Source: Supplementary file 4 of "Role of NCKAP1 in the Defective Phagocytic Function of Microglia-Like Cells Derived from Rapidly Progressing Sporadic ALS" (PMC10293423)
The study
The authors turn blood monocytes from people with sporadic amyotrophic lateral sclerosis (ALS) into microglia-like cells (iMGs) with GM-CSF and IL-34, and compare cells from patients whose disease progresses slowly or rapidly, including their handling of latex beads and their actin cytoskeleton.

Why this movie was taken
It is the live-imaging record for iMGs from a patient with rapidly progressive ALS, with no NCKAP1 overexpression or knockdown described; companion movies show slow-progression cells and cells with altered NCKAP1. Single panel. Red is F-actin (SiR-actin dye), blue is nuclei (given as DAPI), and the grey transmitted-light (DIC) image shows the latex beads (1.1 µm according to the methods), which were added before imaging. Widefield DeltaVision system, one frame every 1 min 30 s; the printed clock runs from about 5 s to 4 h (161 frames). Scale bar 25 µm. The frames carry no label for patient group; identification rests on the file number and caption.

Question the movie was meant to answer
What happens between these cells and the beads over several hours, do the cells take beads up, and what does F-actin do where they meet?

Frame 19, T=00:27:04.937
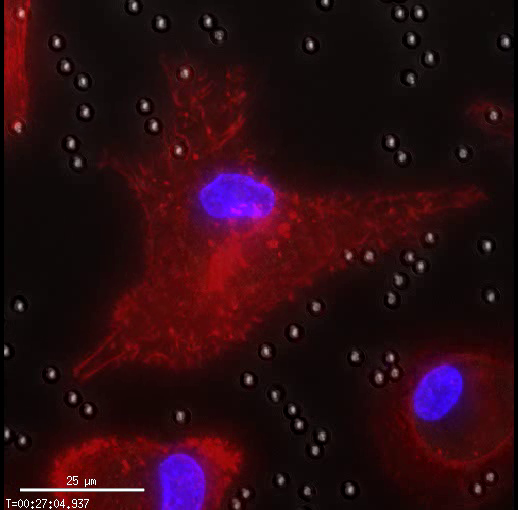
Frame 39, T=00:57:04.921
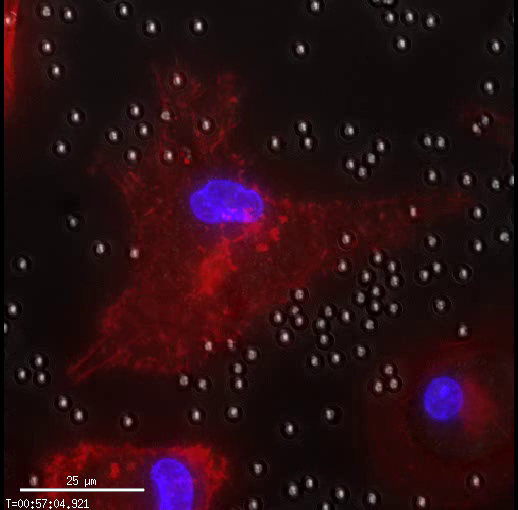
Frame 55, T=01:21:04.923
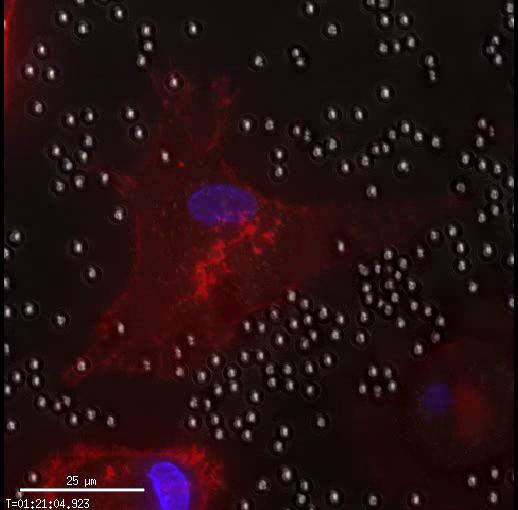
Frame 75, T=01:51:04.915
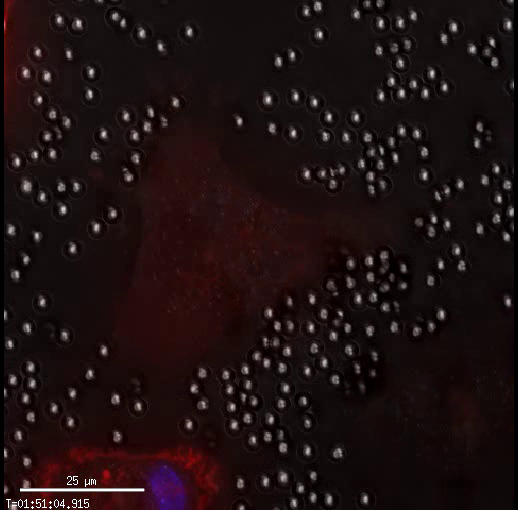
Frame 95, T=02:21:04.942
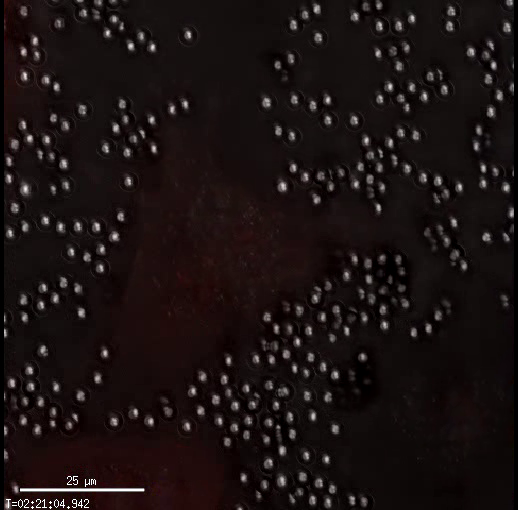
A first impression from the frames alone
Central cell loses all actin architecture within minutes and becomes a smooth, swollen haze without shrinking or visibly fragmenting. Seen: strands, edge cable and perinuclear clumps are present at frame 55. By frame 60 an even SiR-actin haze fills a smooth outline with a rounded bulge at the upper process. The formerly concave edge is filled out, and the haze is brighter over the body than over the arm. Established: shrinkage, blebbing and nuclear fragmentation are expected of apoptosis, whereas ballooning is expected of lytic death. Inference: abrupt cortex failure with swelling, such as pyroptosis, necroptosis, ferroptosis or photodamage necrosis. The background mentions no cell death, so any uptake reading from this field is confounded.

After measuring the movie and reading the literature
Patient immune cell's skeleton collapses during filming, likely death
In about five minutes the filmed cell loses its actin skeleton and bulges as dying cells do, 4 of the 5 cells measured across four movies collapse in a similar way, and the paper prints this collapsed cell as its "300 min" picture of poor particle uptake without mentioning death.

No permeability dye, volume measurement or unlit control exists for these movies, so what follows shows a collapse and only infers death.

The central cell collapses without recovery. Between frames 56 and 59, about four and a half minutes, its fine actin texture falls to a third (7.9 to 2.7), while beads stay sharp and the bottom cell barely changes. As the rest dims, the base of the upper process brightens and balloons, a second smooth lobe forms at lower left, and thin processes remain as ghosts. The first reader's observation holds with corrections: projected area does not grow, the concave edge is not filled out, and a slow fade of actin and nuclear stain came first.

Four of five measured cells collapse: the central and bottom cells here, the NCKAP1-knockdown cell and the NCKAP1-overexpressing cell. The unmodified slow-progression cell holds for most of four hours, then dims late. That is one or two cells per condition.

Lytic death of some kind is the best reading (0.8), by likeness to attached, swelling macrophages in published films. Lack of area growth and a lingering dye haze count against a seen rupture. Pyroptosis specifically is not supported: with the same dye, pyroptotic corpses keep actin filopodia. Imaging and culture stress is the leading but untested cause (0.5), a recognised risk with Hoechst and near-UV light. Strong nuclear fading preceded two of four collapses, but it was modest in the knockdown cell and absent in the overexpressing one.

The source paper shows the collapsed cell without comment. Fig. 5e's "300 min" panel matches movie frame 59, clock about 1 h 27 min, and "200 min" matches frame 49, about 1 h 12 min; each stands clear of every other frame. Labels and clock disagree, and I cannot say which is wrong. Text and legend describe impaired phagocytosis; keyword searches found no viability control.

Consequence: for this one cell, failure to take up beads after about 1 h 25 min cannot be read as a phagocytic defect. Earlier frames deserve caution too, since the stain was already fading. The fixed-cell bead counts (Fig. 3e) do not rest on this movie. An NCKAP1-linked fragility is conceivable (0.07). A permeability dye, with some fields left unlit until the end, would separate light damage from intrinsic death.

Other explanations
(1) Pyroptosis or other regulated lysis intrinsic to ALS(R) cells, 0.1 (part of the 0.8). For: attached cell, bulging, minutes-scale; ALS(R)-iMGs over-respond to LPS. Against: 1 of the 4 collapses is an ALS(S) knockdown cell; SiR-actin filopodia persist on pyroptotic corpses in PMC11695261, whereas texture vanishes here; no stimulus or marker.
(2) Bead-induced lysis, 0.05 (part of the 0.8). For: the overexpressing cell collapsed after beads gathered on it. Against: few beads lie on the central cell; the bead-laden ALS(S) cell lasts longest.
(3) Lysis of unassigned cause, 0.15 (rest of the 0.8).
(4) Apoptosis with secondary necrosis, 0.05 for the central cell. Against: nucleus not fragmented, no break-up. Open for the right-hand cell.
(5) Non-lethal actin disassembly, detachment, bleaching or focus shift, 0.1. For: slow fading, no area gain. Against: beads and the bottom cell stay sharp, the upper base brightens as the rest dims, no recovery.
(6) Other, 0.05.

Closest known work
Nearest, opened: PMC6294780, live macrophage pyroptosis: attached cells swell 30-50% over about 13 min, then rupture. Same: attached cell, minutes-scale change. Differs: stimulated, SYTOX and volume measured.
PMC11695261 (opened): SiR-actin imaging of pyroptosis; corpses keep F-actin filopodia. Differs: texture is lost here.
PMC11468280 (opened): Hoechst toxicity and near-UV concerns in live imaging. Same risk; different cells and a gentler protocol.
PMC8887023 (opened): ALS monocyte-derived microglia with impaired uptake tracking progression, NLRP3/ASC specks in 3% of unstimulated cells; no filmed death in the passages read.
Search abstracts only, not opened: PMC4611486, PMC8718804 (light damage), PMC10987646 (ferroptosis rupture).
Left as new: only that collapses of this kind occur in this paper's own uptake movies and that one collapsed frame is printed as an uptake panel. The biology is of a known kind.

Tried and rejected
Focus loss, splice or repeated frames: rejected. Pure bleaching: rejected for the step (bulge brightens, bottom cell steady); it may explain the slow fade. Growth in projected area: tested, not found. Filled-out concave edge: tested, not found. Nuclear fading as a light-dose gauge: strong before 2 of 4 collapses, modest in 1, absent in 1, so not a consistent predictor. Not testable here: membrane permeability, cell volume, dark and dye-free controls, light dose.

